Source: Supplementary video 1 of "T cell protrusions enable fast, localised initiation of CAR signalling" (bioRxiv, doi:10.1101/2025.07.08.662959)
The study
The authors film living Jurkat T cells (a human T cell line) carrying a chimeric antigen receptor (CAR) against HER2 as they meet HER2-positive SK-BR-3 breast cancer cells. They ask how the shape of the T cell surface, with its actin-rich protrusions and the flatter main body membrane, relates to where the receptor and signalling proteins are.

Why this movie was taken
It is the basic example of an encounter between a CAR-expressing T cell and its target. The Jurkat cell transiently expresses HER2-CAR-GFP and the evenly distributed plasma membrane marker SNAP-CAAX; the SK-BR-3 cell is stained with CellMask Orange, a plasma membrane dye. The colour key is not given in the text; from the frames, magenta is most likely the SK-BR-3 cell, cyan the T cell membrane marker and yellow the CAR. Single-panel live confocal time-lapse at 37 °C, 50 frames; the printed clock (min:s) runs from 00:00 to 12:15, about 15 s per frame. Scale bar probably 5 µm.

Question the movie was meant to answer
How do the T cell's surface shape and the distribution of the CAR behave over time when the T cell meets a target cell?

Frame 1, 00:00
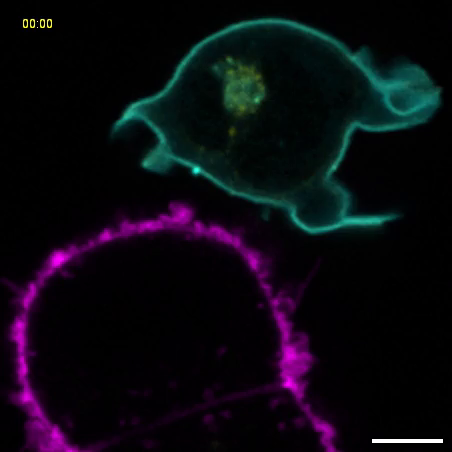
The T cell has not yet engaged its target: a gap of about 2 µm still separates its membrane, marked by SNAP-CAAX, from the CellMask-stained SK-BR-3 cell in this plane. A HER2-CAR joins a HER2-binding domain to intracellular T cell signalling domains, so binding HER2 on the tumour cell can trigger activation without a peptide-MHC ligand. First the two membranes must come close, and in T cells generally finger-like protrusions interrogate the target surface [PMC10036606]. Because SNAP-CAAX spreads evenly over the membrane, it serves as a reference to tell true CAR enrichment from mere folding of membrane.

The Jurkat cell is already restless without contact, extending thin sheets and a finger-like process, plus a rounded lobe near the target, while the rest of its membrane runs smooth. The brightest CAR sits in a cluster inside the cell, shared with some SNAP-CAAX, probably Golgi and recycling endosomes holding newly made or internalised receptor. The cluster lies toward the side away from the target, so it shows no polarisation yet. Surface CAR is faint but detectable along the outline; relative to SNAP-CAAX the broad far-side sheet carries no more of it than the smooth body, and probably less, so nothing here suggests that CAR is preloaded on protrusions. The SK-BR-3 cell is studded with short projections, so both partners will meet with rough surfaces.

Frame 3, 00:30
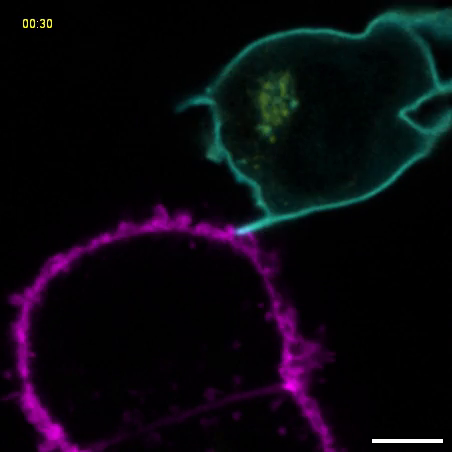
The T cell has made first contact through a thin protrusion while most of its body stays clear of the target. By 00:15 a curved process about 3 µm long reached from its underside toward the SK-BR-3 cell; by 00:30 the tip meets the CellMask-stained membrane, where the two membrane signals overlap, although confocal resolution cannot prove molecular contact. Such rapid growth fits actin polymerisation, though part of the process may have swung in from another plane.

Meanwhile the T cell body has shifted a few micrometres away from the target, yet the process is now straight and the body tapers into its base. This suggests a tether under tension, perhaps held by CAR–HER2 bonds or other adhesion. No CAR enrichment is detectable at the tip, so engagement remains unproven. The far-side lobes and sheets keep remodelling, and the internal CAR pool moves with the body without clearly polarising to the contact.

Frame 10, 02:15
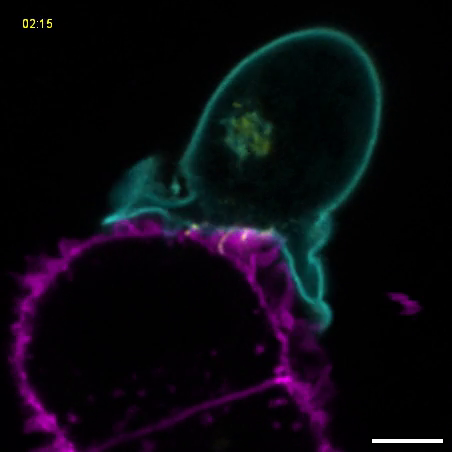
The T cell has turned its tether into a broad contact with the target, and CAR is now enriched there. CAR rises about threefold relative to SNAP-CAAX at the touching protrusion by 00:45 and forms short streaks by 01:00–01:30, while contact is still narrow. From 01:45 the T cell spreads quickly: sheets on both flanks reach down over the SK-BR-3 cell, and by 02:15 the apposition spans about 12 µm. This fits CAR–HER2 binding that traps receptor and triggers actin-driven spreading, although signalling is not imaged.

The target takes part too: from 01:15 its CellMask-stained membrane rises into loops and ruffles at the contact and by 02:15 is piled up beneath it. The CAR streaks outshine SNAP-CAAX locally, so folded membrane alone cannot explain them. One curves along these target ruffles, so T cell protrusions pushed between target folds, or T cell membrane wrapped around target projections, could both have gathered receptor; CAR transferred to the target is an alternative.

Meanwhile the T cell's far side loses its sheets and becomes smooth, so protrusive activity in this plane is now concentrated near the contact. The internal CAR pool sits slightly nearer the contact but remains several micrometres away, so the early surface enrichment probably comes from CAR already on the membrane.

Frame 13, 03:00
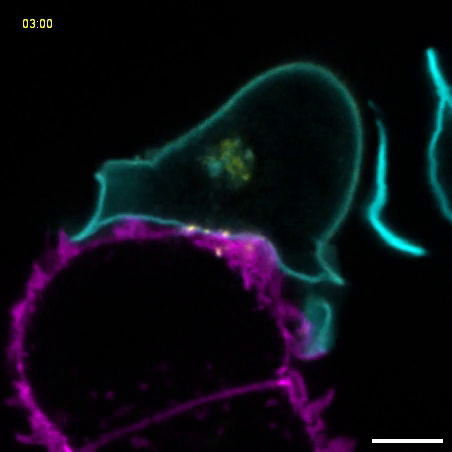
The T cell is now pulling its body down onto the target, turning a necked attachment into a broad-based contact. Its rear drops about 2 µm, and on one flank the separate sheet merges with the body as cytoplasm fills in behind it, while its edge advances roughly 2 µm over the SK-BR-3 cell. Actin-driven spreading with receptor adhesion probably drives this. The opposite flank folds and extends without clear net advance; its detached-looking piece is probably joined out of plane.

CAR enrichment does not keep pace with spreading. It stays in a few spots in the older central contact, while newly spread membrane carries SNAP-CAAX with little detectable CAR, consistent with local clustering. The curved CAR streak has shortened to a spot, so the protrusion may have retracted or left the plane; transfer remains possible. The internal CAR pool nears the contact, largely carried with the body.

A second SNAP-CAAX-rich cell, without detectable CAR, enters at 03:00, with a probable sheet facing the first T cell.

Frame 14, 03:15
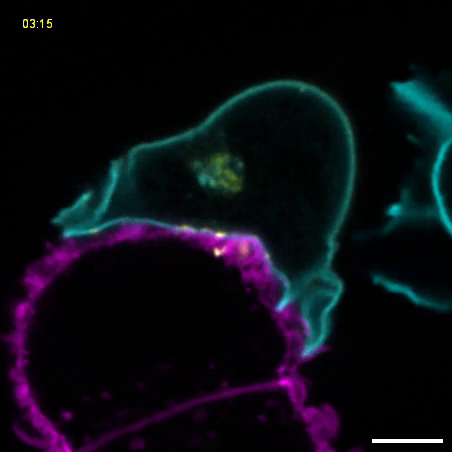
The T cell keeps flattening onto its target, its rear sinking about another micrometre in 15 s while the smooth back membrane grows no new sheets. On the flank nearest the internal CAR pool, the leading edge creeps roughly half a micrometre farther over the SK-BR-3 cell, and a fold lifts free behind it, probably an actin-driven ruffle that failed to adhere. On the opposite flank, the piece that looked detached now joins the body, supporting an out-of-plane link, and a pointed process presses against the target.

CAR remains clustered in the central contact, and the spot set among the target's folds persists and looks brighter. This weakens simple retraction but still cannot separate an embedded protrusion from transfer. Faint CAR near the advancing edge hints at new clusters. The internal pool again mostly moves with the body.

The neighbouring cell completely rearranges its sheets without touching the target in this plane; such searching resembles the first T cell's behaviour before contact.

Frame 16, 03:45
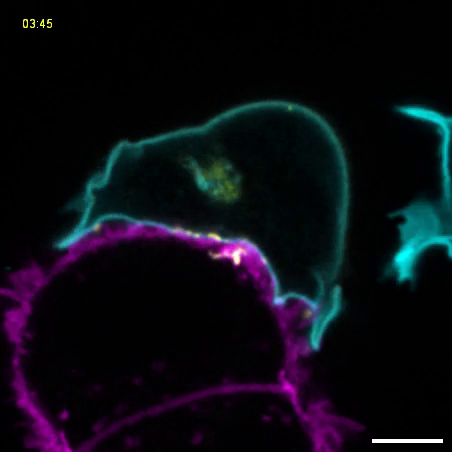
The T cell is consolidating its contact, and CAR gathers there fast: the bright CAR signal along the contact rises by more than half within 30 s. The rear sinks about 1 µm by 03:30, then about 0.5 µm more, while loose margins become body. On the flank nearest the internal CAR pool, the edge advances under a micrometre, then nearly stalls as folds behind it are taken up into the filling cytoplasm. On the opposite flank the body fills in too, draping membrane over a target bulge. This probably reflects adhesion and actin-driven spreading drawing on membrane stored in folds.

The CAR spots among the target's folds join into a short branched streak, arguing against the earlier idea of simple retraction; an embedded, branching T cell protrusion is plausible, but transfer is not excluded. The CAR cluster near the advancing edge persists, supporting the earlier hint of clustering there, and a new one emerges beside the target bulge. Clusters therefore now form beyond the central contact. A single small CAR dot is also visible on the smooth rear, away from any contact, so not every CAR spot needs HER2. The internal pool still mostly follows the body, though its SNAP-CAAX-rich part elongates, perhaps membrane tubulation.

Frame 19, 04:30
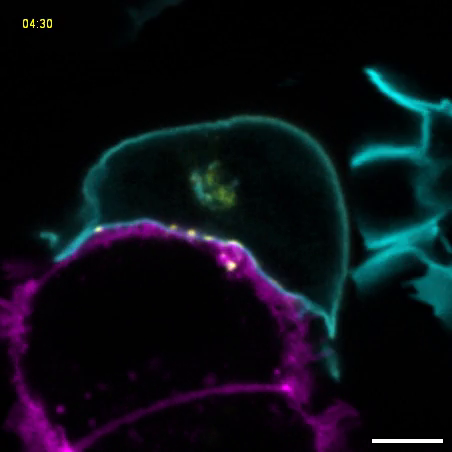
The T cell is moulding itself into a smooth cap on its target. Its rear settles steadily, about 1 µm in 45 s, and the shoulder between dome and flank evens out. On the flank nearest the internal CAR pool, folds are largely smoothed and the edge advances about 1 µm. On the other flank, the apposition over the target bulge straightens by 04:00, but the pointed edge then gains little. Adhesion and cortical tension probably flatten the membrane while actin keeps exploring at the rim.

CAR is reorganising more than spreading. The central streaks resolve into separate spots, and the cluster near the advancing edge persists and brightens while the edge moves past it, suggesting anchorage to target-bound HER2. The cluster beside the bulge is gone from this plane, so it was not clearly a lasting site. The branched streak among target folds condenses into one deeper spot, compatible with a shortening embedded protrusion or transferred CAR.

The neighbouring cell's sheets now reach almost to this T cell's flank; contact is unresolved.

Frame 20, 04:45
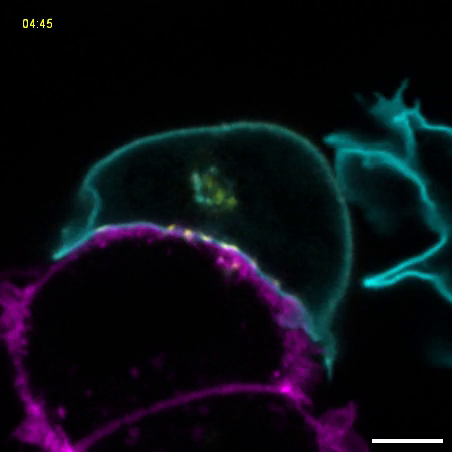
The T cell is extending its seal around the target on the flank far from the internal CAR pool. Where the margin had stood off the SK-BR-3 membrane, body now presses against it about 2 µm farther along, and the isolated tip joins a continuous pointed process. SNAP-CAAX overlaps the target bulge, probably a sheet draped over it. The opposite edge stalls with a fold behind it. The rear sinks about 0.4 µm, much of it shared with the target.

CAR spots now appear along this flank's contact, probably as receptor meets HER2 there, while the central spots persist. The cluster near the opposite edge dims by about half but holds its place, so local anchorage remains plausible. The deep spot also loses about half its CAR signal and looks split, so the embedded structure may be dispersing or leaving the plane.

The neighbouring cell swings its sheets within 15 s, and one now abuts the T cell's flank. No CAR gathers there, so this touch alone does not visibly recruit receptor.

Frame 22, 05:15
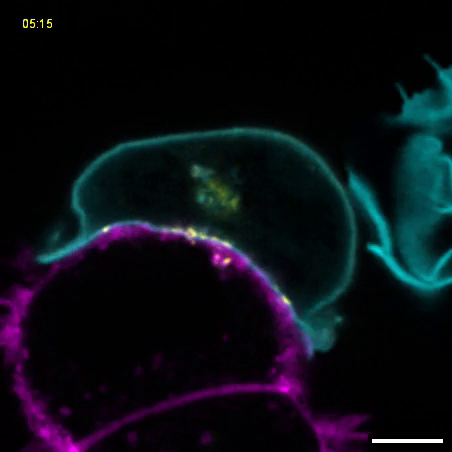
The T cell now caps the target with two kinds of edge: a full body and, ahead of it, thin sheets. On the flank nearest the internal CAR pool, cytoplasm fills the fold by 05:00. By 05:15 the body bulges over a narrow step while a flat sheet lies ahead on the SK-BR-3 membrane, its tip gaining about 1 µm, probably through actin polymerisation. On the opposite flank, the pointed process collapses into a rounded ruffle and the body margin draws back, but a thin SNAP-CAAX layer still hugs the target. The rear sinks another 0.5 µm without the target sinking.

CAR spots brighten behind both sheets, and the central spots form a nearly continuous line, consistent with receptor gathering as HER2 engagement matures. The deep spot is bright again, so my suggestion that it was dispersing looks wrong; focus shifts probably contributed.

The neighbour's touches are brief and shifting, still without visible CAR recruitment.

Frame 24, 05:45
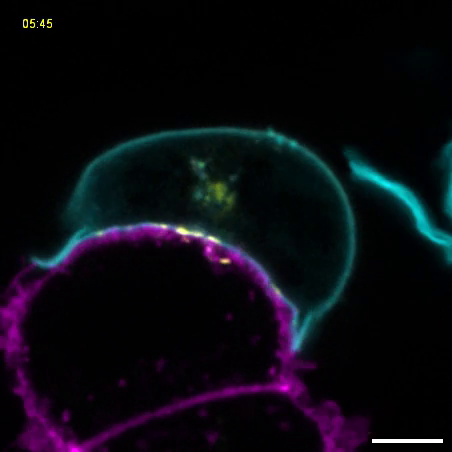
The T cell has paused its descent onto the target and is rearranging its rim and receptor instead. Its rear stays level and the shoulder nearest the internal CAR pool rounds out, suggesting that spreading and cortical tension are nearly balanced. On that flank the thin sheet gains under half a micrometre and its tip curls off the target, probably an actin-driven edge that is not firmly adhered. On the opposite flank the rounded ruffle is gone by 05:30, leaving a tapered process against the target; by 05:45 two thin membranes converge at its tip.

CAR signal becomes more central: spots near both margins dim while the midline brightens into longer streaks. Inward transport by actin flow, known from T cell synapses, could explain this, but no spot is traceable between sites. The deep spot persists.

Small SNAP-CAAX-rich bumps appear on the smooth rear at 05:45, perhaps renewed ruffling. The neighbour's sheet has pulled away, again leaving no visible CAR recruitment.

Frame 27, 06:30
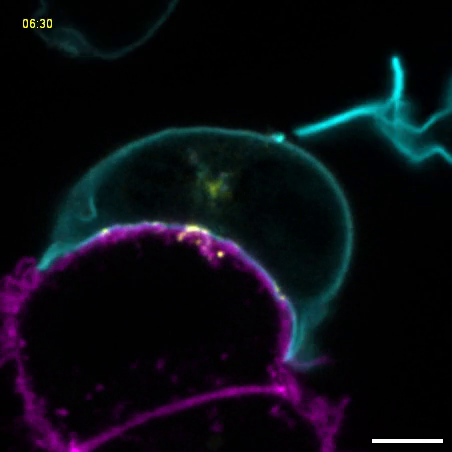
The T cell is converting its leading sheet into a broad edge rather than pulling its body farther down. On the flank nearest the internal CAR pool, a hooked fold rises behind the sheet by 06:00. By 06:30 cytoplasm has filled over the step and body meets the target about 2 µm farther out, though the tip gains no ground. A hook of membrane remains inside the outline, probably an overlapping or infolded sheet. The opposite edge creeps about half a micrometre while its margin frays into hazy sheets. The rear stays level.

The CAR spot on the filling flank brightens roughly in place as body advances past it, and spots persist on the other flank. This weakens my suggestion of inward transport and favours local clustering. Central CAR now curves in among target folds, with the deep spot rounder and slightly nearer the contact, compatible with an embedded protrusion.

The rear bumps persist, ending as one bright knob. The neighbour's sheet becomes branched processes, one nearly reaching it without clear CAR recruitment.

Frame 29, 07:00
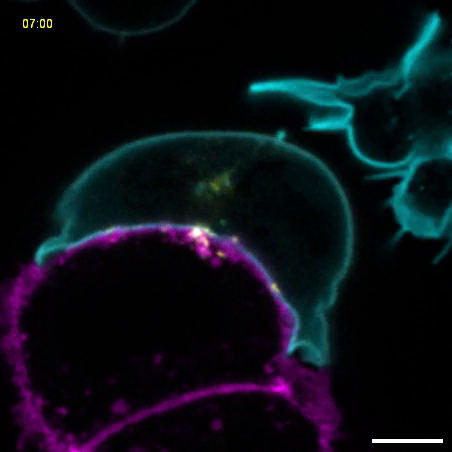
The T cell is still trying out its rim: one flank builds a broad foot while the other gives up ground. Far from the internal CAR pool, the hazy sheets fill in by 06:45, and by 07:00 they form a foot 2–3 µm wide beside the SK-BR-3 cell, arching over a small gap and ending at CellMask-stained membrane that may belong to a second target cell. Actin-driven sheet growth, partly from another plane, probably made it. On the opposite flank, a notch cuts into the newly filled body and leaves a rounded lip ahead of it, so the broad edge I described was not stable. The rear settles only about 0.3 µm.

CAR clusters largely hold position. On the foot's flank, paired spots become one, while the opposite spot dims. Central CAR overlaps target folds strongly, but the deep spot fades. The internal CAR pool is waning: it has shrunk and dimmed in this plane, and its SNAP-CAAX part is weak as well, so the whole compartment is probably moving or leaving focus rather than only releasing CAR.

The neighbour's long process swings away, while the rear knob stays as a short stalk; it is probably a T cell protrusion, though membrane left by the neighbour is possible.

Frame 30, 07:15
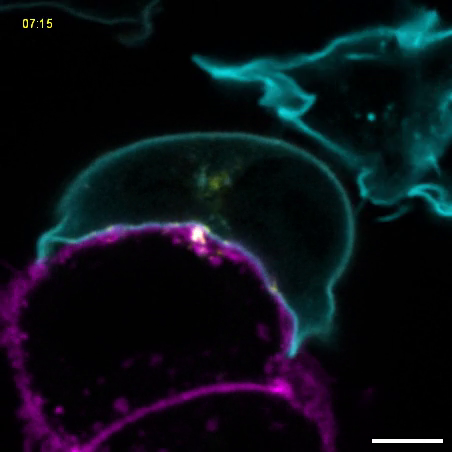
The T cell abandons its new foot within 15 s while its main contact with the target holds. Far from the internal CAR pool, the outer part withdraws about 2 µm, leaving a tapered tip against the SK-BR-3 membrane and a hazy margin. The foot was probably an actin-rich sheet without firm adhesion, although slipping out of plane could contribute. On the opposite flank, the notch opens into a thin-walled sheet that arches over a small gap, its tip still on the target. The rear stays level.

The brightest CAR spot becomes more compact in the central contact, but SNAP-CAAX and CellMask overlap it, so crowded membrane may contribute; the spot on the withdrawing flank dims. The internal pool itself does not clearly approach, but a faint SNAP-CAAX haze with dots and weak CAR lies between it and the contact, perhaps membrane traffic along the cleft between nuclear lobes.

The rear knob disappears, so it was not a lasting protrusion. The neighbour's two rounded profiles give way to one broad, angular body nearer the T cell. A faint thread seems to reach its flank, without visible CAR recruitment.

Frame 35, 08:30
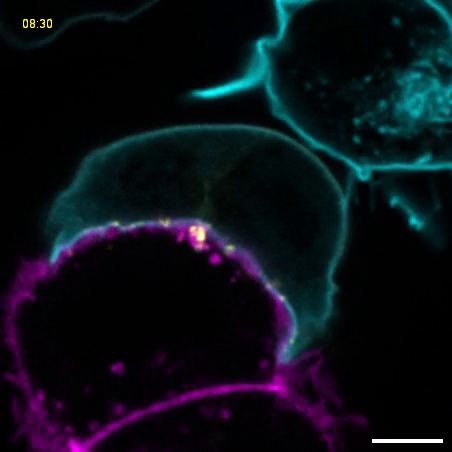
The T cell is holding its contact and gathering CAR along it while its edges keep being rebuilt. Far from the internal CAR pool, a frayed foot regrows by 07:45 and is mostly withdrawn by 08:30, suggesting repeated actin-driven probing. On the opposite flank, the arching sheet closes down and hazy cytoplasm replaces its gap, but its tip retreats about 0.8 µm. The rear rises about 0.6 µm, so descent has stopped.

CAR now dots the contact almost edge to edge, including the far tapered margin. This favours many local clusters, probably at HER2 engagement sites. The brightest site looks more CAR-rich relative to the membrane signals, making crowded membrane alone a weaker explanation.

The internal pool, already waning, dims further by 07:30 and is gone from this plane by 08:00 together with its SNAP-CAAX, leaving a faint forked trace, probably in the cleft between nuclear lobes. Loss of both markers fits movement of the compartment or a focal shift better than release of CAR alone; delivery to the contact is not shown.

The neighbour presses broadly against the T cell's flank around 07:30–07:45, then peels back, leaving a thin apparent thread at 08:30. Even this larger touch recruits no visible CAR.

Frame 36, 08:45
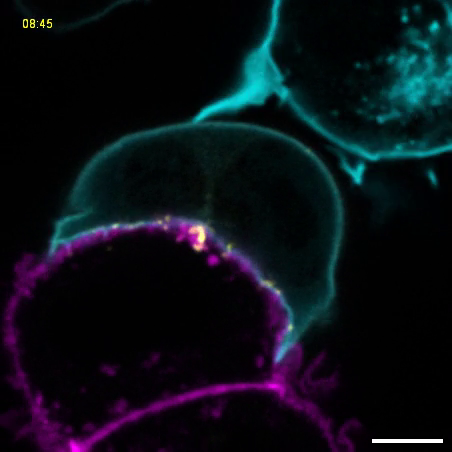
The T cell keeps its contact and CAR clusters while pulling in both loose edges. Far from the internal CAR pool, the hazy foot narrows by about 1 µm to a sharp tip that stays on the SK-BR-3 membrane. On the other flank, the haze resolves into a thin angular sheet over a small gap, so the cytoplasm had not stably filled it. The rest of the outline rounds up and the rear stays nearly level, probably because cortical tension is drawing the body together while adhesion holds the edges.

The brightest CAR site opens into a hook among the target folds, again fitting a curved T cell protrusion, though transfer remains possible. CAR spots brighten toward the far edge. The faint trace in the nuclear cleft becomes beaded, perhaps vesicles, but movement toward the contact is not shown.

The neighbour's thread is gone; its long process swings about 2 µm onto the T cell's rear. No CAR gathers at this touch; one faint dot lies elsewhere on the facing membrane.

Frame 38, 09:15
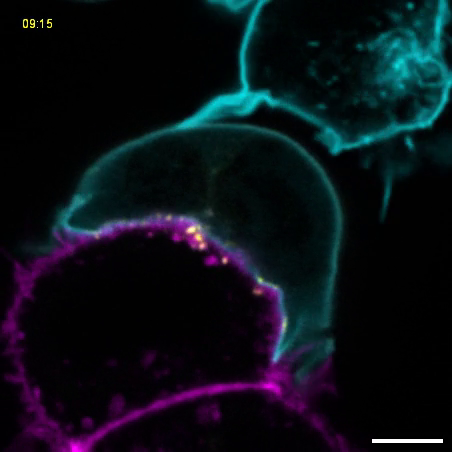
The T cell keeps its adhesive contact while trading territory at the rim. On the flank nearest the internal CAR pool's former position, the angular sheet crumples by 09:00, then pulls back about 2 µm by 09:15 into a folded edge, so it was weakly anchored. On the opposite flank the outer body extends down and a hazy foot reappears over the target's projections, while the sharp tip beside it stays put. This third foot fits repeated actin-driven probing.

The CAR hook breaks up into a chain of spots, and two further CAR spots appear on the target side of the SNAP-CAAX line, overlapping CellMask. Several short T cell protrusions cut in cross-section could produce this, but the pattern makes CAR transfer to the target somewhat more plausible. Small CAR spots on the retreating flank dim.

At the foot of the nuclear cleft, a SNAP-CAAX-bearing patch with weak CAR now abuts the contact from inside. Part of the internal membrane pool may have moved to the contact, as vesicles carrying receptor do in cytotoxic T cells when the centrosome docks [PMC4448150]; contact membrane sloping through the plane could look similar, and no movement was followed.

The neighbour flattens its process along the T cell's rear over a few micrometres. CAR still does not gather there, and the faint dot on the facing membrane has gone.

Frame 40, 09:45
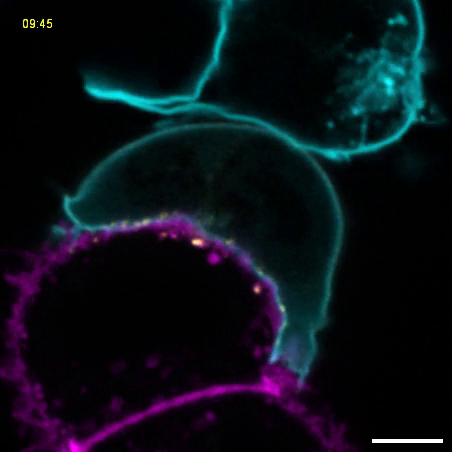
The T cell is tightening its rim while its rear stays level, so it is tidying the contact rather than spreading. On the flank nearest the internal CAR pool, the crumpled fold is absorbed by 09:45 into a blunt, cytoplasm-filled lip, leaving a SNAP-CAAX tuft outside on the target. On the other flank, the hazy foot becomes a narrow filled column reaching the junction of the target cells, while its outer margin draws in about 1 µm. Cortical tension and adhesion probably act together.

CAR specks line the contact more evenly, but the deeper chain shrinks to one bright spot. Another stays fixed about 1 µm on the target side, and small specks persist on target membrane beneath and just beyond the retracted edge. This strengthens the case for CAR transfer, though protrusions joined out of plane remain possible.

The neighbour lifts its process off the rear, then its body presses along the T cell's shoulder, still without recruiting visible CAR.

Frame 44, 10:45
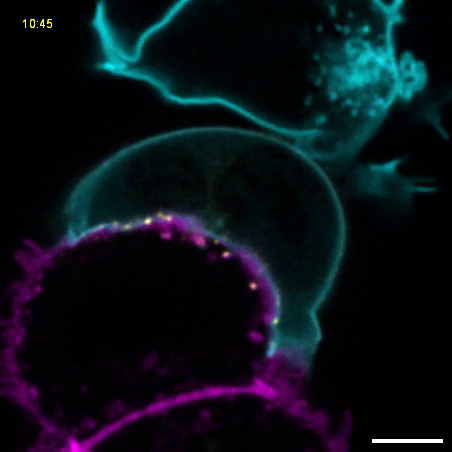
The engaged T cell is calming its rim and holding a smooth cap, while the neighbour, with no target in this plane, keeps building sheets. On the flank that once lay nearest the internal CAR pool, the blunt lip rounds smoothly into the dome by 10:15, leaving a hazy margin, probably sloping membrane. On the other flank, the column withdraws about 1 µm, trailing a thin thread until 10:30, which suggests a retraction fibre peeling off the target. The rear stays level.

CAR coarsens: specks beneath the smoothed flank become fewer, brighter spots, and one spot stands out near the opposite edge. The brightest deep spot loses most of its CAR signal at 10:45 while CellMask remains, and a spot nearby brightens. The isolated target-side spot persists, shifting slightly with the target membrane, and carries little SNAP-CAAX. This fits transferred CAR, though an embedded protrusion remains possible. The SNAP-CAAX patch at the foot of the nuclear cleft still abuts the contact, so it is not a momentary flicker.

The neighbour gathers its folded process clear of the rear and sprouts new sheets elsewhere. Its body still touches the shoulder without visible CAR recruitment.

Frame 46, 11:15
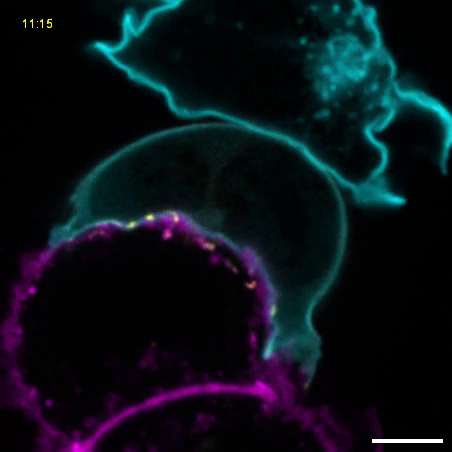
The neighbour spreads over the back of the engaged T cell, which shows that a broad cell contact alone does not gather CAR. By 11:00 its detached-looking sheet, tipped with spikes, joins its body; by 11:15 cytoplasm fills in behind and its membrane lies along the dome for roughly 10 µm. Adhesion and actin-driven spreading probably drive this, yet no CAR enrichment appears there.

On the target side, the T cell holds its cap but starts probing again. The flank once nearest the internal CAR pool draws in at its shoulder and pushes out a foot of under 1 µm. The opposite flank narrows above a swollen foot, whose pointed tip carries a faint CAR speck, so the calm rim I described was temporary.

CAR stays concentrated in a few contact spots. A CAR spot reappears within about a micrometre of the deep site that dimmed at 10:45, so that loss may have been a shift in position or focus. Several CAR- and CellMask-positive spots, some elongated, now lie about 1–1.5 µm inside the target, separated from the T cell's contact membrane by unlabelled cytoplasm and carrying little SNAP-CAAX. This looks more like receptor taken up by the SK-BR-3 cell than like protrusions, although links out of plane are not excluded.

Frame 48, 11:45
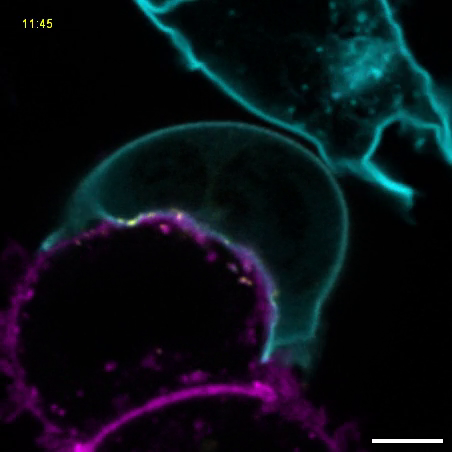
The neighbour lets go of the engaged T cell, while the CAR-rich contact with the target holds. It still lies along the dome at 11:30, but by 11:45 it has peeled back, opening a gap of up to about 1 µm and leaving contact only near its lowest corner. No membrane tethers or CAR spots remain on the exposed dome, suggesting weak adhesion without detectable receptor trapping.

The T cell again remodels its rim. On the flank nearest the internal CAR pool, a ruffle lifts by 11:30. By 11:45 the filled body edge has drawn back about 2 µm behind a hazy sheet, whose tip has crept under 1 µm outward. On the opposite flank, the swollen foot shrinks and its neck straightens, probably through cortical tension, while the sharp inner tip stays fixed.

CAR stays brightest near the base of the new sheet, but the opposite-flank spot dims. One deep target-side spot loses CAR while another persists, leaving transfer versus embedded protrusions unresolved.

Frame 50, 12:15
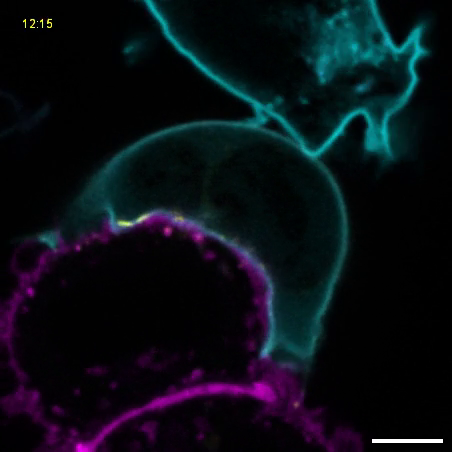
The T cell ends the movie still gripping its target, with its remaining CAR concentrating locally as the rim is rebuilt. On the flank once nearest the internal CAR pool, the bright spot lengthens by 12:00 into a nearly continuous streak about 2 µm long, well above the local SNAP-CAAX signal. CAR–HER2 engagement probably holds receptor there, although the filled body edge draws back almost 1 µm. Ahead of it, the hazy sheet's tip lifts over a rounded target projection and sends out a faint process. The opposite foot fills in and lowers about 1 µm, again probing, while the rear stays level.

CAR elsewhere is less stable: the opposite-flank spot fades, and the deep target-side spot compacts at 12:00, then disappears at 12:15. The bright CAR signal over the whole contact zone is now about a third of its level at 08:45, while CAR on the free dome has barely changed since then, so bleaching alone does not explain the loss. Internalisation, shedding or uptake by the target, or a shift of the contact out of the plane could; transfer remains unproven.

The neighbour's release was only temporary: it pulls in its long process and touches the dome again at a pointed corner and a short bridge, still without visible CAR recruitment.

